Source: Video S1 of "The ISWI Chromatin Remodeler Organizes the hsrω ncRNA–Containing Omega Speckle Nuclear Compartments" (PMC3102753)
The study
The authors use fly genetics, imaging of fixed and live cells, and biochemistry to ask how the chromatin remodeler ISWI and the non-coding RNA hsrω relate to each other. Omega speckles are compartments in the nucleoplasm that contain the nuclear hsrω RNA and RNA-binding proteins (hnRNPs).

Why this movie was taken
To watch omega speckles and chromatin together in living cells, which fixed preparations cannot show over time. It is a composite of four clips shown one after another: the first three are Malpighian tubule cells (polytene nuclei), the fourth is diploid gonadal cells. Green is an omega speckle hnRNP tagged with GFP, either Hrb87F-GFP or Sqd-GFP; which one is used in each clip is not stated. Red, in clips 2-4 only, is the histone H2A-RFP, marking chromatin. No mutation or treatment is mentioned. Each clip was acquired over 2-5 min; the frame interval and scale are not given, and many file frames are repeats.

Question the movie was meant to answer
How do omega speckles behave over time in the nuclei of living cells, relative to chromatin, in polytene and diploid nuclei?

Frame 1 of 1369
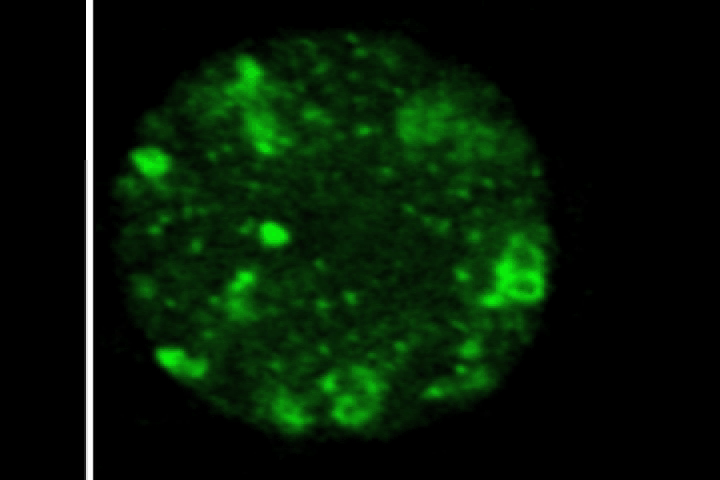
This nucleus, from a Malpighian tubule cell, is holding its GFP-tagged hnRNP (Hrb87F or Sqd) in several pools at once. These proteins bind nascent transcripts and help process and export them. From other work, hnRNPs not engaged on transcripts are held in omega speckles, nucleoplasmic particles built around the nuclear hsrω RNA, which is made at locus 93D; stress makes the speckles merge and draws hnRNPs to 93D. Tubule cells replicate their DNA without dividing, so their polytene chromosomes and large nucleus leave wide spaces between chromatin in which single speckles can be followed.

The tagged hnRNP is almost wholly nuclear, so its signal stops sharply at the nuclear edge. Scattered small puncta fit individual omega speckles, and a weaker haze between them fits soluble protein or hnRNPs on transcripts. Larger compact bodies and ring-shaped assemblies near the periphery could be speckle clusters, or hnRNPs gathered on active chromosomal sites; with no chromatin marker in this clip, I cannot separate these. The hnRNP-poor interior is possibly the nucleolus or condensed chromatin.

One frame cannot show dynamics. The clip will test whether the speckles stay put, roam, or fuse and split, and the later H2A-RFP clips whether chromatin constrains them.

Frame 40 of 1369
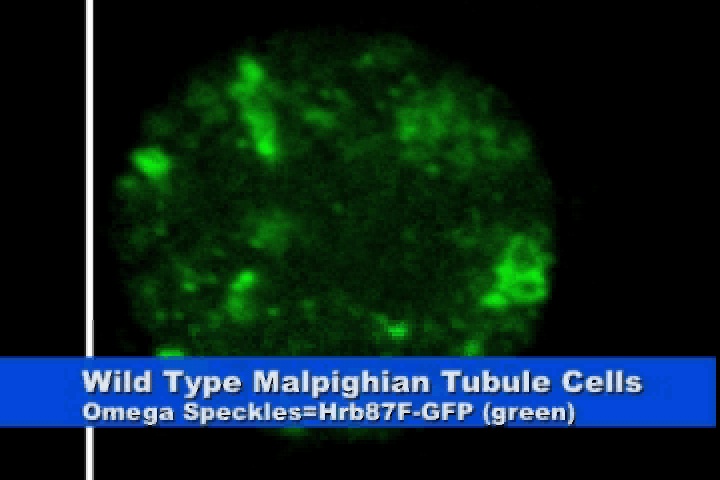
The nucleus holds its hnRNP in two populations with different mobility. The label identifies this as a wild-type cell carrying Hrb87F-GFP. The elongated assembly and the ringed cluster at the nuclear edge keep their place, as expected if they are anchored, probably to transcribing chromosomal sites or the nuclear periphery; the elongated one's inner tip swells, so it may be gaining hnRNP or have a speckle lying against it. The small puncta between them, probably single omega speckles, change pattern at almost every view. This fits particles wandering through the interchromatin space and crossing the optical section, although some could be assembling or dissolving.

One compact interior body behaves differently: it stays bright and jitters by about 2% of the nuclear width per view, then is abruptly replaced by a faint, wider haze. The haze suggests it drifted out of focus or released its Hrb87F. A bright spot nearer the lower nuclear periphery is not this body relocated, since it is already there while the body is still bright. Neighbouring assemblies stay sharp, so a whole-nucleus focus shift is unlikely.

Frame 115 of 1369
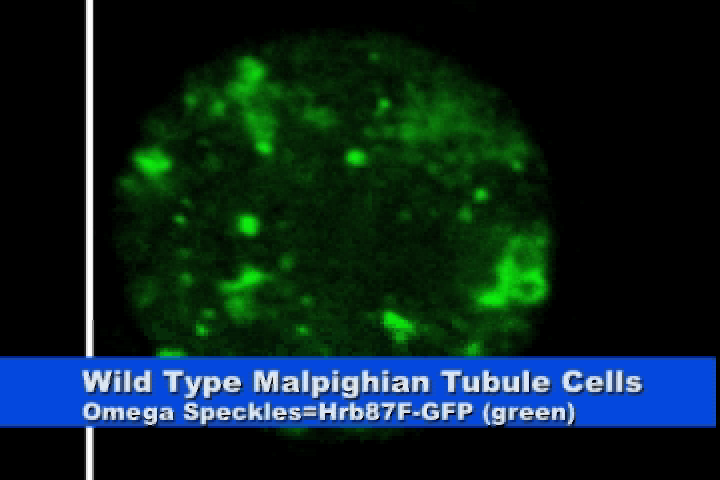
A compact Hrb87F body pulls away from the inner tip of the elongated assembly, so material held on an anchored pool can leave it as a discrete body. The swollen tip is joined by a neck to a round body, which stays against it for a few views, separates with a clear gap, then fades. The tip loses about a third of its Hrb87F just as the body appears and stays narrower, as expected if the body budded off or had been docked there. The body carries more signal than the tip lost, so some of it probably came from another depth.

The interior haze clears over the same period. Later another compact body appears near the same tip and wanders back and forth in short steps between the elongated and curved assemblies. By the end a second round body has joined it in the interior, and near the lower edge two bodies give way to one and then to an irregular, perhaps composite one. The round bodies appear already compact, which favours entry into the optical section over local assembly, though sampling could miss rapid coalescence.

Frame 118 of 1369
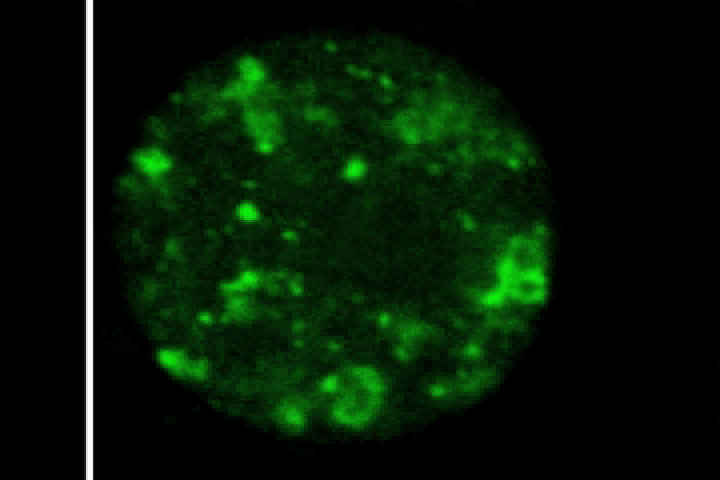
The Hrb87F bodies move independently of one another, which argues for local motion within the nucleoplasm rather than drift of the whole nucleus. The two compact round bodies in the interior both persist but shift a short way toward each other, while the peripheral double ring and the elongated assembly hold their places. Short, uncoordinated steps like these fit diffusion within confined interchromatin spaces, though two positions cannot exclude directed transport.

The irregular body that had recently appeared in the lower interior is now a small spot and a dim haze. It may have loosened, releasing its hnRNP, or moved out of the optical section. The small puncta have again largely changed pattern, and faint material now lies beside the curved assembly, perhaps speckles gathering there, but no fusion is resolved.

A ring at the lower periphery, previously hidden by the caption, shows that hnRNP around a hnRNP-poor core occurs at more than one site. Such rings might surround chromatin, which this clip cannot test.

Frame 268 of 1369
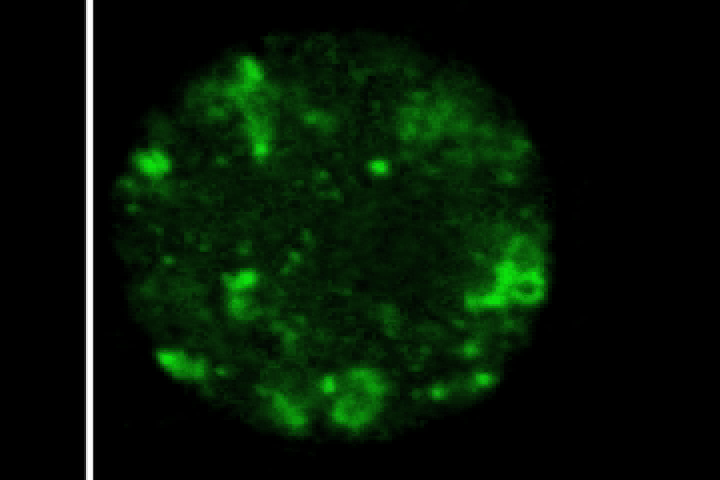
An Hrb87F body visits the curved assembly and comes off again, so anchored pools and mobile bodies touch without necessarily merging. The left interior body dims while drifting toward the assembly. A bright body then appears just above it and settles against its upper end; signal at that end rises by more than half, then returns to its former level as a body lifts off, leaving a loose haze that clears. A body passing above or below the assembly could look similar.

The upper body can be followed through nearly the whole interval, some 45 successive views. It steps about 2% of the nuclear width at a time with no preferred direction from step to step, while anchored assemblies barely jitter. It covers a lane nearly a fifth of the nucleus long but less than a tenth wide, which fits diffusion in an elongated interchromatin space, though this is one track. Twice it dims and recovers close by, so it probably leaves the focal plane instead of dissolving. Lower bodies also fade and return.

The peripheral double ring loosens, one ring becoming less distinct, so anchored hnRNP rearranges too.

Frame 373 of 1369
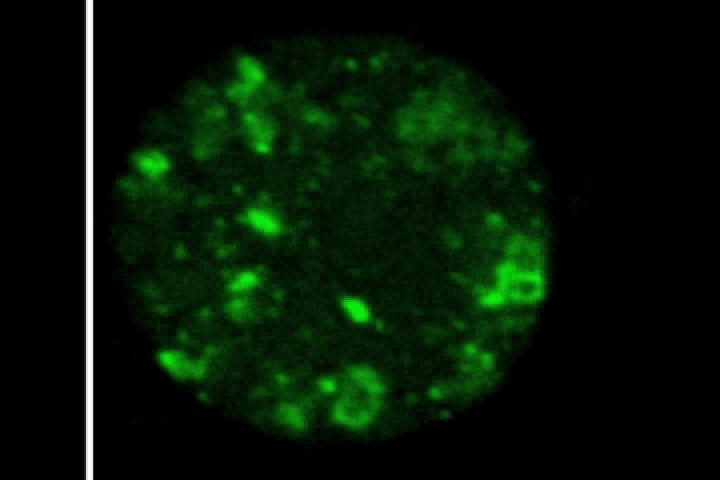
A second long Hrb87F track again looks like random wandering and not transport. After the upper interior body dims and is lost, a faint spot in the lower interior brightens within a few views into a compact body. It moves toward the curved assembly, then turns back most of the way without touching it. Its steps are again about 2% of the nuclear width and uncorrelated in direction, with its whole path spanning about a tenth of the nucleus. It alternates between round and elongated, so it may be deforming or turning in interchromatin space, though motion during the scan could stretch it too.

Another bright body appears above the curved assembly where there had been only diffuse haze for several views, brightening, dimming and brightening again. The haze fits a body rising into focus, but also hnRNP condensing there.

Most anchored assemblies hold their places, while the elongated one now has a clearer gap and lower-right peripheral material has regrouped. A small body beside the ringed cluster comes and goes; no fusion or budding is resolved here.

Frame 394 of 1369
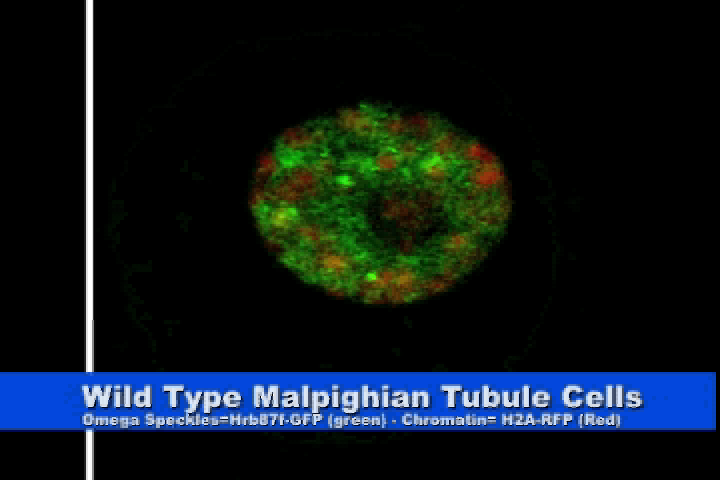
The clip now turns to a second wild-type tubule nucleus, whose chromatin can be seen through H2A-RFP. Its chromatin forms discrete patches, many at the nuclear edge, that keep their places while Hrb87F fills the spaces between them. Against this fixed landscape, Hrb87F puncta, probably omega speckles, change position. One beside a lower chromatin patch is replaced by one a short step away at the margin of the next patch, where it stays. Another nearby is lost as a bright spot emerges above the central hollow. The first change fits a short hop between chromatin domains, but exchange of two speckles through the optical section would look the same.

Where Hrb87F and H2A overlap, hnRNPs may be on transcribing chromatin, or the two may lie at different depths. The hollow excludes most Hrb87F around a weak H2A core, suggesting a nucleolus with internal chromatin, though no nucleolar marker confirms it. Large ringed assemblies are not evident here, so whether they surround chromatin stays open.

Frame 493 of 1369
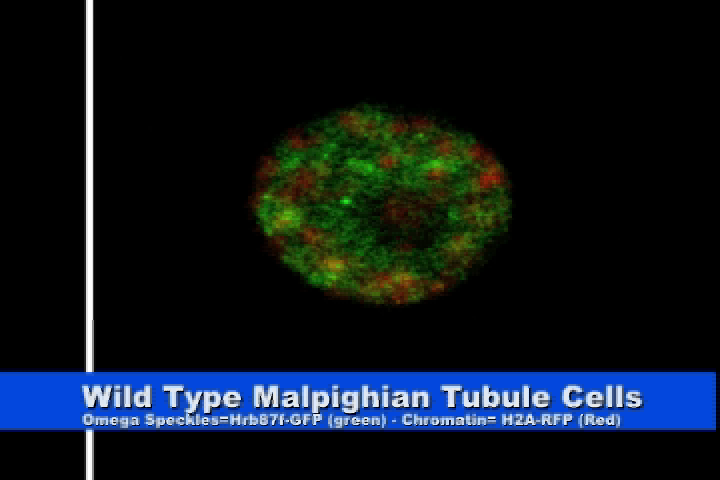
Two Hrb87F speckles now show how chromatin shapes their motion: one skirts a domain and another stays in a pocket beside one. The first slips from the inner margin of the lower chromatin patch along its flank to the nuclear edge, shifts a little there, then dims and is lost. The H2A patches and the hollow's weak core barely move meanwhile, so the speckle is moving within the nucleus. Short steps like these fit diffusion through interchromatin channels, with chromatin acting as a barrier, though one path cannot prove it.

The second speckle sits between the hollow and the peripheral chromatin opposite. It is present over several successive views, drops out, then a spot returns to the same pocket for a similar run, jittering within about a tenth of the nuclear width each time. This is probably one speckle moving in and out of the optical section, although refilling of a favoured site by different speckles would look the same.

The speckle above the hollow probably drops toward its rim and fades, and a bright spot later reappears nearby. Hrb87F overlapping the left chromatin stays, strengthening the case for a chromatin-associated pool. No fusion is resolved.

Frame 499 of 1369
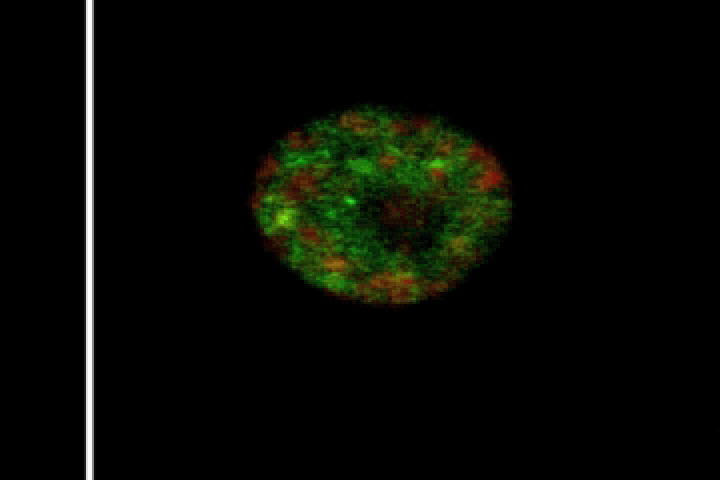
Over this short interval the nucleus is nearly static, and its Hrb87F speckles hold their local positions instead of roaming. The bright speckle at the hollow's rim persists, moving at most a very small step toward the hollow without entering it. The H2A patches and the hollow's weak core stay in place. A speckle that lingers like this is probably confined in a small interchromatin pocket or loosely tethered, with larger hops only occasional, but the interval is too brief to choose between these.

Hrb87F overlapping the left chromatin looks somewhat more concentrated, while its overlap with the lower-left patch weakens, leaving H2A more distinct there. The spot between the hollow and the opposite chromatin also fades. These could reflect hnRNP exchange on chromatin and speckle movement through the section, but they are close to scan noise, so I would not call them recruitment or release. No fusion or splitting is resolved.

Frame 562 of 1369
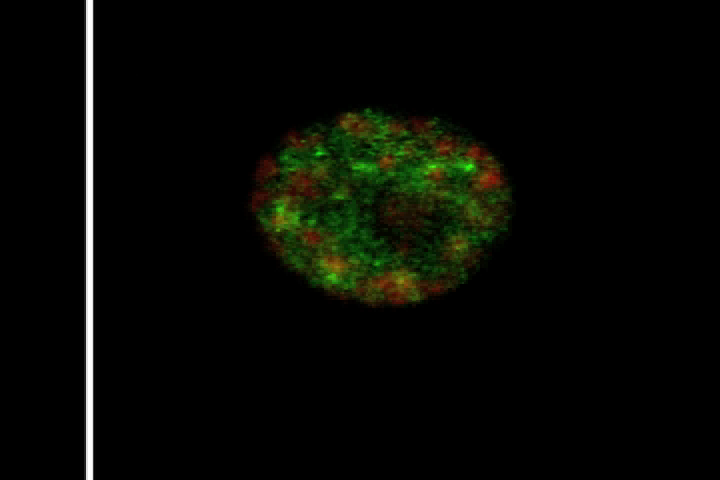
The Hrb87F speckles alternate between residence and departure, while the chromatin around them stays put. The speckle at the hollow's rim dims and is lost, so its lingering was temporary and argues against a lasting tether. A bright spot then appears above the hollow and is soon lost. Another returns to the pocket between the hollow and the chromatin opposite, stays for several views and disappears. This is the third such occupation of that pocket, so the space itself probably favours speckles, by trapping one that drifts through the optical section or by weak binding nearby; identities are lost between visits, so local reassembly remains possible. Later a spot emerges nearby, against the inner margin of a strong peripheral H2A patch.

A broader Hrb87F band above the hollow persists among small H2A patches, probably a replenished interchromatin pool. Hrb87F at the left chromatin also remains, but its intensity and distribution fluctuate, so its earlier brightening was not sustained recruitment. The hollow stays poor in Hrb87F, and no fusion is resolved.

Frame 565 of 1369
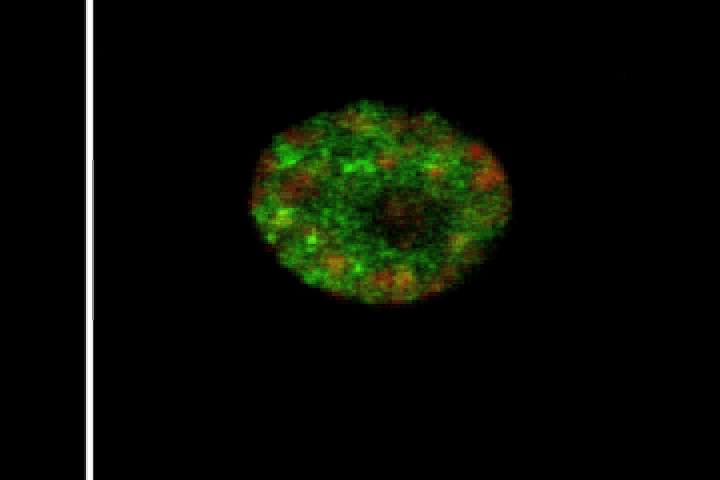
The same tubule nucleus now shows Hrb87F redistributed all at once because the clip has returned to its opening views, so this is not a biological step. The diffuse Hrb87F brightens by more than a third across the nucleus and speckles change everywhere together, down to the speckle pattern seen when this nucleus first appeared. The brightening is therefore the earlier, less bleached signal and not an influx of hnRNP.

I would not link the speckle lost beside the strong peripheral H2A patch to the new one at a small lower-left patch, nor call the spot now on the inner flank of the neighbouring patch a hop.

Comparing the end of the clip directly with its beginning does show what lasts. The main H2A domains keep their arrangement, the hollow still excludes most Hrb87F around its weak H2A core, and the band above it and the left chromatin overlap remain. Those are the durable pools; speckle positions are transient.

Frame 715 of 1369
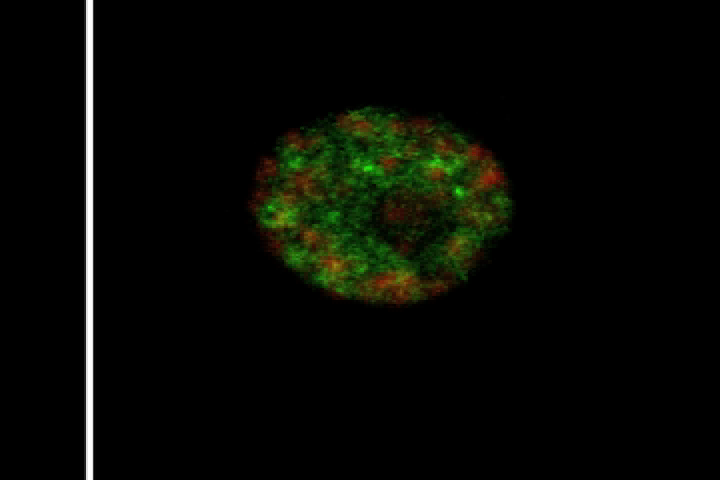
This nucleus is repeating the movements already described, because the clip is being replayed, so they are not a second, independent set. A Hrb87F speckle reaches the margin of the lower H2A patch, passes along its flank to the nuclear edge, lingers there and fades. Speckles then occupy the pocket between the hollow and the opposite chromatin, leave it and return, exactly as before.

The biological reading therefore stays the same: speckles probably take short steps around relatively fixed chromatin, sometimes staying in one pocket, then leave the optical section or disperse. Hrb87F remains at the left chromatin and above the hollow, but diffuse Hrb87F dims across the nucleus by about a quarter, while H2A-RFP loses only about a tenth. Photobleaching of the GFP explains this better than export, since the decline is gradual and widespread and no new hnRNP pool grows in its place; the cytoplasm stays too dark to test export directly. No fusion or splitting is resolved.

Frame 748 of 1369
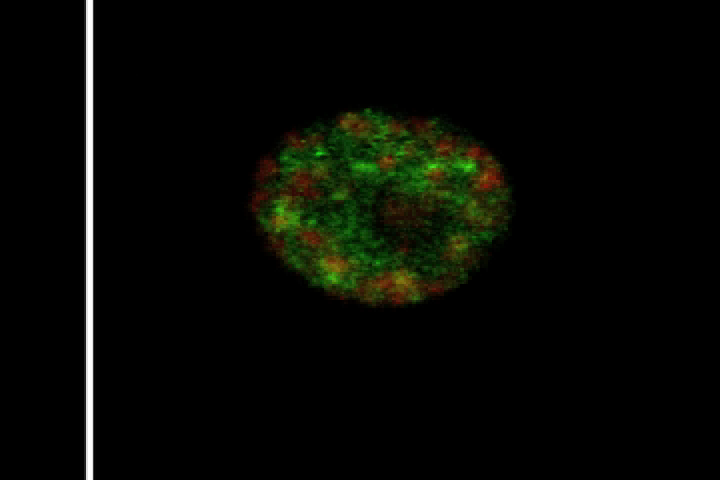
The Hrb87F speckles turn over in their usual spaces with the H2A domains fixed, but these views are still the replay and add no new events. The compact speckle between the hollow and the strong peripheral H2A patch is lost from its pocket again. After a gap a bright spot appears a short way off, near the outer end of the Hrb87F band above the hollow. It keeps its place beside that chromatin while becoming broader and less compact, which fits a speckle pausing in an interchromatin pocket, though it could be local condensation within the band.

The second viewing brings out one detail not described before. On the hollow's other side, small spots appear in a row near the left chromatin and are almost gone by the next view. Several speckles may have crossed the section together, or image averaging may show one moving speckle repeatedly, so I would not call this splitting. The left chromatin overlap persists.

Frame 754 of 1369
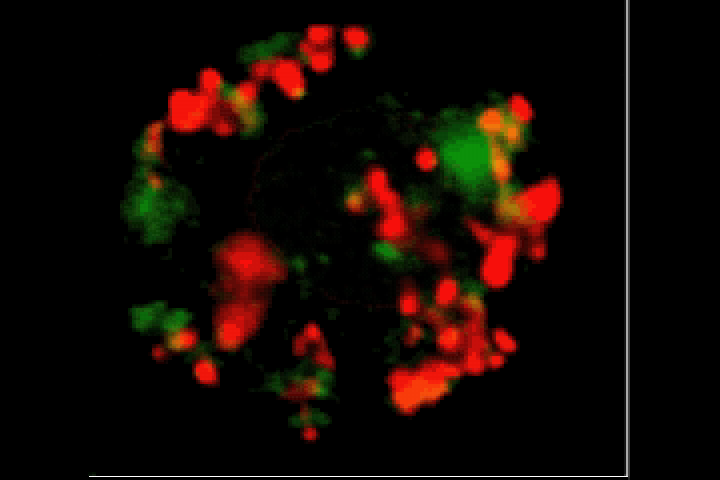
The movie now turns to a different nucleus, by the stated order the third clip and so another polytene tubule nucleus; the abrupt change is therefore not chromatin condensation in the previous one. H2A marks compact blocks and short chains, probably polytene chromosome segments cut by the optical section, many lying along the nuclear edge and some in the interior.

The tagged hnRNP, Hrb87F or Sqd here, occupies mostly the spaces beside this chromatin. Two broad pools lie on opposite sides of the nucleus, one pressed against H2A blocks with overlap along their border, and smaller bodies sit next to other blocks. These pools could be clustered speckles or hnRNP on active loci, while the few weak puncta in the interior may be single speckles. The large regions lacking both signals may include nucleolus, but display contrast could also hide dilute hnRNP. The faint oval outline inside is residue of the previous clip, not a membrane. Movement cannot be judged yet.

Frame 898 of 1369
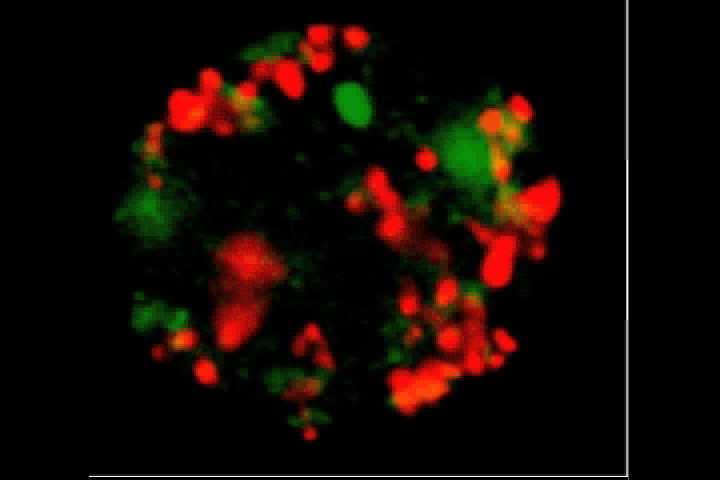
A body rich in the tagged hnRNP, probably an omega speckle or small cluster, stays beside an interior chromatin chain for about 30 successive views. It hovers just below the chain, touches its lower tip, then overlaps the H2A there and shifts slowly across. The H2A blocks stay fixed, so the body itself moves. It then dims for a few views before a bright body stands on the opposite flank. The simplest reading is one body working round or past the chain's end, but a second one arriving is possible. Diffusion along the chromatin surface, perhaps with weak contacts, would explain the long stay; the overlap could mean it passed above or below the chain. A smaller spot then lies against it, and both are lost.

In that same step a larger, smooth oval body is in the upper interior, already full-sized where nothing comparable had been. With chromatin fixed and in focus, it probably moved into the section, although rapid coalescence or a pause between images is possible. Another compact body near the lower chromatin came and went within about ten views, while the two broad pools persisted, supporting anchored or continually replenished hnRNP there.

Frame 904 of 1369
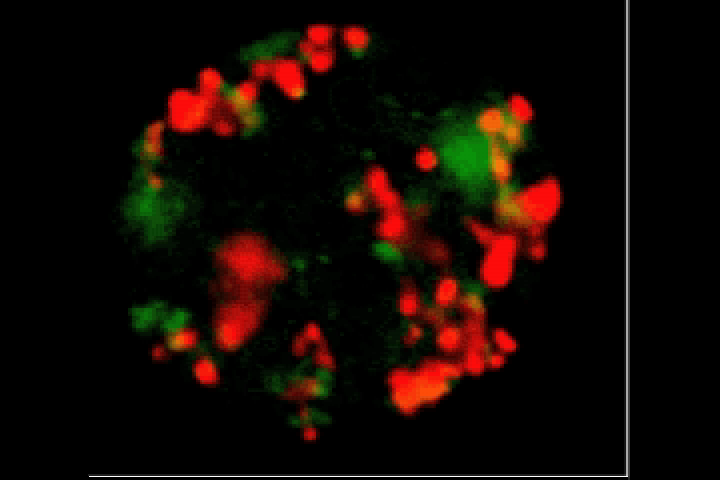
The tagged hnRNP changes in many places in a single step here, so this third nucleus is probably being replayed from its start rather than reorganising. The large oval body in the upper interior disappears outright between successive views, while a compact body returns just below the interior chromatin chain, where the body I followed around that chain began. Small patches beside the upper peripheral and lower H2A blocks change in the same step. I would therefore not read this as the oval body dissolving, or its hnRNP moving to the chain; the faint outline left in its place is compression residue, not a shell. How long such a body lasts stays unknown.

The H2A blocks keep their arrangement across the jump, and the two broad hnRNP pools sit beside the same chromatin. Over the span of this clip, chromatin and the large pools are therefore stable, while the compact bodies turn over between them.

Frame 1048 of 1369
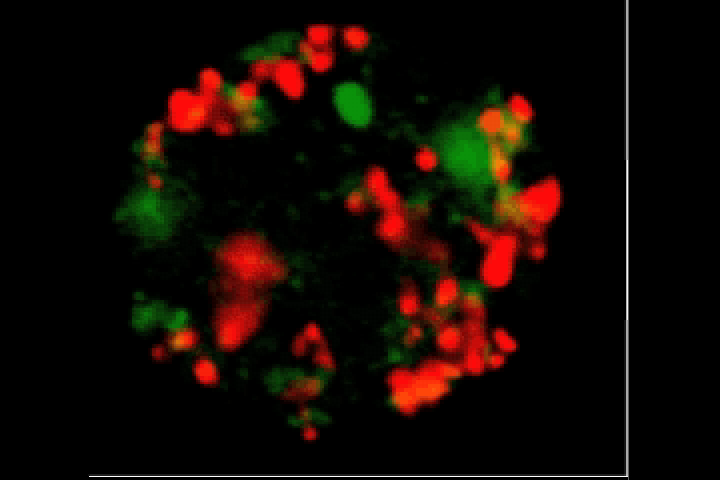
This third nucleus is repeating its sequence, which confirms the replay. The hnRNP body again passes from below the interior chromatin chain to its tip, overlaps the H2A there, dims, and a body stands on the opposite flank. A smaller spot then joins it before both are lost, and the smooth oval body reappears at full size in that same step. This is the same single passage seen again, so it adds no independent support for movement along chromatin.

The repeat does allow a comparison. The body at the chain stays traceable for about 30 views before it first dims, whereas a similar compact body in the open lower interior lasts only about ten, fading once and returning before it becomes small, loose patches. Brief contacts with chromatin, or confinement beside it, may slow a speckle's departure, but one example of each is weak evidence, and the second may simply have left the optical section or dispersed. The H2A blocks and the two broad hnRNP pools remain in place. The oval body still has no visible precursor, so its entry into the section remains likelier than gradual local growth.

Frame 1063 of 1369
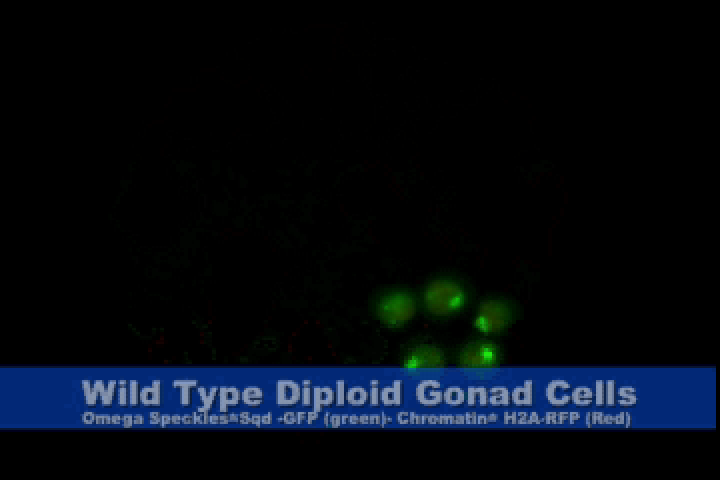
The movie now turns to wild-type diploid gonad cells, where the hnRNP is Sqd-GFP. Each of five small nuclei holds a diffuse Sqd pool, and in most of them one strong focus sits at or near the nuclear edge; the leftmost has only weak spots. H2A gives a dim signal overlapping the diffuse Sqd, without the separate blocks of the polytene nuclei. Diploid chromatin probably leaves only narrow spaces that this resolution cannot separate.

The foci lie on different sides in different nuclei, so no shared orientation is evident. Each could be clustered omega speckles or Sqd on an active locus. 93D is a candidate, since paired homologues in fly somatic cells can give one spot, but nothing here marks it and these may be germ cells.

The foci largely hold their places so far, with small changes in shape and brightness too slight to call movement or splitting. Faint outlines around the group are residue of the previous clip, not other nuclei.

